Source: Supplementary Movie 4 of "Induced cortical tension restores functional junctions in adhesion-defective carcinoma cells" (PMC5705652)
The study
The authors use human colon carcinoma lines, mainly HT29, that express E-cadherin and catenins but do not organise normal apical junctions. They treat the cells with drugs or deplete proteins with siRNA, and examine junction proteins, actin and myosin by immunostaining and live imaging.

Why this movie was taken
It follows actin live in control HT29 cells (a separate movie shows cells depleted of αE-catenin). The cell expresses Lifeact-EGFP, which labels F-actin (white; brighter means more labelled F-actin). Yellow asterisks mark neighbouring cells, which are not visible themselves. Nocodazole (10 µM), an inhibitor of microtubule polymerisation, is added after imaging starts; the label "+ Nocodazole" is printed in frames after addition. Single panel, spinning-disc confocal, focused on the apical part of the cells. Frames every 2 min for 64 min (33 frames). No clock or scale bar is visible in the first and last frames.

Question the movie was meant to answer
Does the F-actin of the cell, in its interior and at its edges facing neighbours or free space, change after nocodazole is added, and if so how, where and when?

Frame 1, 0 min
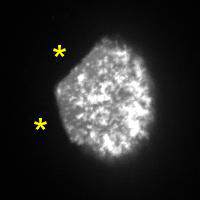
This HT29 cell keeps its apical actin in a patchy, unbelted state before the drug arrives (no "+ Nocodazole" label yet). In well-polarised epithelia, E-cadherin and its catenins couple neighbouring cells to a continuous belt of actin and myosin II just below the apical surface, and tension in that belt holds the junctions in order. HT29 cells have the adhesion proteins but do not build normal apical junctions, and this cell fits that: Lifeact shows F-actin concentrated in irregular clumps and short curved ridges across the apical region, probably microvillus clusters or small folds, densest toward the free side. The two borders facing the marked neighbours are straight and smooth, as expected where cells press or adhere together, yet they carry no continuous bright actin line; only the corner between them is slightly enriched. The free margin is ragged, with short fine projections.

Nocodazole will test whether microtubules help maintain this arrangement. In other cells, microtubule loss releases the Rho activator GEF-H1, which raises myosin contractility through RhoA and ROCK. If that operates here, actin could redistribute or the cell could contract, but Lifeact reports only F-actin, so Rho and myosin activity would have to be inferred.

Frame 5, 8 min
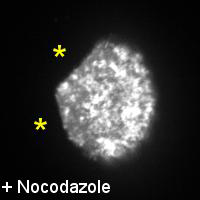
The cell's apical actin is turning over continuously, and it did so before the drug as well as after. The nocodazole label first appears at 6 min, so at most a few minutes of exposure have passed. The bar-shaped cluster in the middle of the apical surface had already rounded into a compact clump by 4 min, without drug, and has broken into smaller pieces by 8 min. The large accumulation near the free side keeps its general place but changes shape. Reshaping within 2 min fits fast assembly and disassembly of F-actin, probably in microvilli or small folds that cluster and separate; it sets the baseline against which a drug effect must be judged.

No such effect is clear yet. The borders facing neighbours still lack a continuous actin line, and the cell has not contracted. A brighter patch at the corner between the neighbours is within this normal turnover. Microtubules are probably only starting to depolymerise, and any Rho–myosin response would follow that.

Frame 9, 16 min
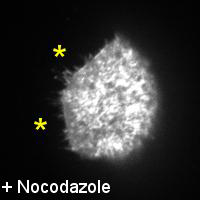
Six to ten minutes into nocodazole, this cell's apical actin is reorganising beyond its earlier turnover. At 10 min F-actin was still lopsided, massed toward the free side with isolated puncta near the neighbours. From 12 min it spreads back across the apex, and by 14–16 min the coarse clumps have largely given way to a finer mesh with oblique streaks, roughly parallel to one neighbour-facing border. Aligned actin suggests rising tension, consistent with the GEF-H1–Rho–myosin route, though neither Rho nor myosin is seen here and a small focus shift could sharpen the mesh.

The neighbour-facing edges also change. Fine spikes appear near the corner between the neighbours at 12 min and line much of both borders by 16 min. That corner has drawn in slightly, so they may be retraction fibres still anchored to the neighbours, or new filopodia or microvilli. A thin actin line is faintly visible along part of one straight border, but there is no continuous belt, and the cell has not clearly contracted overall.

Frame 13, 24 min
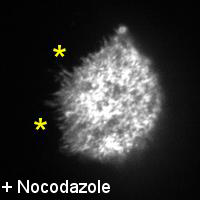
Twelve to eighteen minutes into nocodazole, the cell builds a fringe of F-actin spikes toward its neighbours while its dense apical actin draws back from them, and no junctional belt forms. The thin actin line along one border is still traceable at 20 min, then disappears. Spike tips advance slightly past the former border and the dense actin behind them recedes by a few per cent of the cell's width, so near the corner between the neighbours the fringe roughly doubles in width from 16 to 24 min. Spike growth and retreat of the cortex from anchored tips probably both contribute. Streaks run inward from the edge, and the brightest F-actin, massed toward the free side earlier, now lies nearer the middle of the apex. Bundles there converge into a star-like focus at 20–22 min and loosen by 24 min, perhaps a brief local contraction, though ordinary turnover could do the same.

A round, actin-rimmed knob appears at 24 min where one border meets the free margin. It is probably a bleb, which would fit raised cortical tension from Rho–myosin activation, but the cell outline has not shrunk.

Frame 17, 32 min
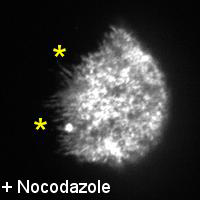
Eighteen to twenty-six minutes into nocodazole, this cell is blebbing and its dense apical actin keeps withdrawing from its neighbours while its free side spreads. The knob seen at 24 min shrinks to a bright point by 26 min and is gone by 28 min, and a small one shows briefly on the free margin at 26 min. Another appears at 30 min just inside a neighbour-facing border as a hollow actin ring, condensed by 32 min into a solid bright spot. In other cells, blebs swell in seconds, regain an actin shell, then are pulled in over 1–2 min, probably by myosin [PMC4632591]. The ring-to-spot change fits that retraction and thus a contractile cortex, though Rho and myosin remain inferred.

Behind the corner between the neighbours, dense actin recedes by a further 2–4% of the cell's original width while the longest spikes, nearly parallel, keep their tips in place, as fibres anchored at their outer ends would. The free margin moves outward by about 5%, partly in one step at 26 min where a focus change may contribute, and becomes a smoother arc. Actin-poor patches slowly open in the interior mesh, and no continuous actin belt forms.

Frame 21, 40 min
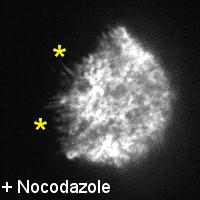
Twenty-six to thirty-four minutes into nocodazole, this cell keeps spreading on its free side while its apical mesh goes on opening actin-poor patches. Those patches were already forming by 28–32 min; they widen slightly by 36–38 min, one near the middle of the apex and others toward the free margin, with thicker strands and clumps between them. Myosin pulling filaments together could produce this, in line with the inferred Rho activation, but a spreading apex or a slightly deeper focal plane would also thin the mesh. At 40 min haze blurs the fine detail, so the rounded gap and small actin ring near mid-apex probably look coarser than they are.

The second bleb finishes retracting: its bright spot shrinks at 34 min and is gone by 36 min. A small actin-rimmed knob, probably another bleb, stands out at 40 min where a neighbour-facing border meets the free margin. The free margin gains a further few per cent of the cell's width, so the cell still shows no overall contraction. Spikes toward the neighbours persist with their tips in place, and no continuous junctional belt has formed.

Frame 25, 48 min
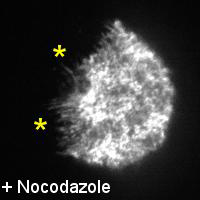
Thirty-four to forty-two minutes into nocodazole, this cell carries its dense apical actin further from the neighbours, mainly around the corner between them. The withdrawal had been gradual, but at 46 min it jumps: the bright edge at the corner recedes into a notch and the free margin steps outward by about 5% of the cell's original width, both in the same direction. Spike tips at the corner stay where they were, so the whole cell did not drift; instead the dense apical actin shifted away from the neighbours, or the focal plane changed, since that frame is also slightly softer. The fringe lengthens into near-parallel fibres with stationary tips, which supports fibres anchored to the neighbours or substrate while the cortex is pulled back, probably by myosin. No continuous belt forms at these borders.

The knob at 40 min flattens by 42–44 min, and another, probably a bleb, appears at 46 min at the opposite end of the neighbour-facing edge, then shrinks by 48 min. Fine mesh is visible again at 42 min, but an actin-poor patch toward the free side persists and enlarges. Only the neighbour-facing side withdraws, so this is not whole-cell contraction.

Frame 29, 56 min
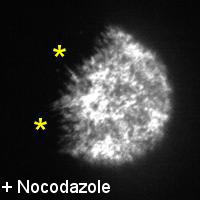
Forty-two to fifty minutes into nocodazole, this cell's dense actin swings back toward its neighbours and its free margin returns to where it stood at 44 min, then holds. Both margins reverse together by 50 min, so the displacement at 46–48 min was transient, or a brief focus change, and the inward move of the free side is not evidence of wider contraction. The far end of the neighbour-facing edge also loses its bright tip as the bleb of 46 min finishes retracting.

At the corner between the neighbours, dimmer actin partly refills the notch, and the curved fibre there becomes a straight spike, as a slack fibre would when pulled taut, though it may simply have been remodelled. An actin ring appears among the corner fibres at 50 min, condenses to a bright crescent at 52 min and is gone by 54 min, repeating the probable bleb cycle. Spikes elsewhere on these borders persist but look less distinct.

Inside, F-actin gathers into denser masses behind the corner and near part of the free margin, and a small actin-poor hole opens within the first by 54 min. Still no continuous junctional belt forms.

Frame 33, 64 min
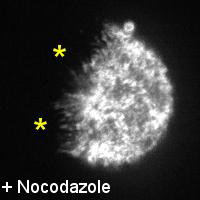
Fifty to fifty-eight minutes into nocodazole, this cell keeps blebbing and draws its dense actin farther from its neighbours than at any earlier time, without contracting as a whole. At the end of the neighbour-facing edge that blebbed at 24 and 46 min, an actin ring stands out at 58 min, condenses into a solid knob at 60 min and shrinks to a point by 62 min. A new ring appears beside it at 64 min. This repetition fits a contractile cortex whose hold on the membrane keeps failing and resealing at that end.

From 58–60 min, dense actin withdraws again around the corner and along one border, and stays withdrawn to 64 min, leaving dim material and long, nearly parallel spikes. Tips along the other border hold their place, as anchored fibres would, while those near the corner shorten or dim slightly. The free margin shifts outward only a little. By now the dense edge near the corner lies roughly 15–20% of the cell's original width inside its starting position.

To the end, F-actin remains a shifting mesh with dense patches and fringed borders, and no continuous junctional belt forms. Rho–myosin activation remains the probable cause, but was not measured here.

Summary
This HT29 cell continuously remodels its apical F-actin, and after nocodazole the remodelling becomes polarised relative to its neighbours. At 0 min, Lifeact shows scattered clumps, massed toward the free side, behind smooth, beltless neighbour-facing borders. Clumps already reshaped within minutes before the drug label appeared at 6 min. By 14–16 min the clumps had given way to a finer, weakly aligned mesh and spikes lined the borders with neighbours. From about 10–12 min, dense actin withdrew from the neighbours in a gradual trend with brief swings (46–48 min) and a further step from 58–60 min; near the corner it ended 15–20% of the cell's width inside its start. Spike tips advanced slightly, then mostly held, so the fringe lengthened. The free margin spread from about 14 to 46 min, leaving the apical outline in this plane about a quarter larger. Probable blebs came and went from 24 min. In other cells, microtubule loss activates RhoA through GEF-H1 and can cause ROCK-dependent blebbing [PMC2808253]. Tension on anchored actin would explain much of this, but neither tension nor myosin was measured in this cell. In the companion movie of myosin light chain in HT29 cells, myosin condenses into bright cortical patches after nocodazole, which supports it.

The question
Yes, F-actin changes after nocodazole; the movie answers this partly. Neighbour-facing edges change most: smooth at 0 min, spiky at 16 min, deeply fringed at 32 min, and farthest from the dense actin at 60–64 min. A faint border line at 16–20 min did not persist, and no continuous belt formed. Inside, coarse clumps became a mesh by 16 min; from about 22 min actin-poor patches opened and dense patches gathered behind the fringe and near the free side. The free edge became a smoother, advancing arc without comparable spikes. One cell, a short baseline, no vehicle control and possible focus steps (for example at 26 and 46 min) leave causation unproven.

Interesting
First, long spikes form mainly toward neighbours, and their tips stay near the original border while dense actin withdraws. They are probably actin bundles under tension, anchored at their outer ends: in the companion movie of a laser-cut spike on a nocodazole-treated HT29 cell, the cell-side stump recoils while the outer piece stays. In the companion αE-catenin-depleted cell, only a few thin fibres appear and blebs cover the surface, so a catenin link may anchor them. That is one cell each. I am confident of the asymmetry, moderately of the anchoring. Imaging E-cadherin and both cells' membranes would show whether tips end on cadherin.

Second, probable blebs recur where a neighbour-facing border meets the free margin (24, 40, 46, 58 and 64 min), though others arise elsewhere. The cortex may be weakly attached there. I am fairly sure of the ring-to-spot cycle, unsure of the site preference. A membrane marker, blebbistatin and more cells would test both.

Third, dense apical actin shifts away from neighbours while the free margin advances, so the cell may be repolarising or bulging rather than contracting. Confidence is moderate; z-stacks, substrate-adhesion markers and vehicle controls would separate these from focus drift.

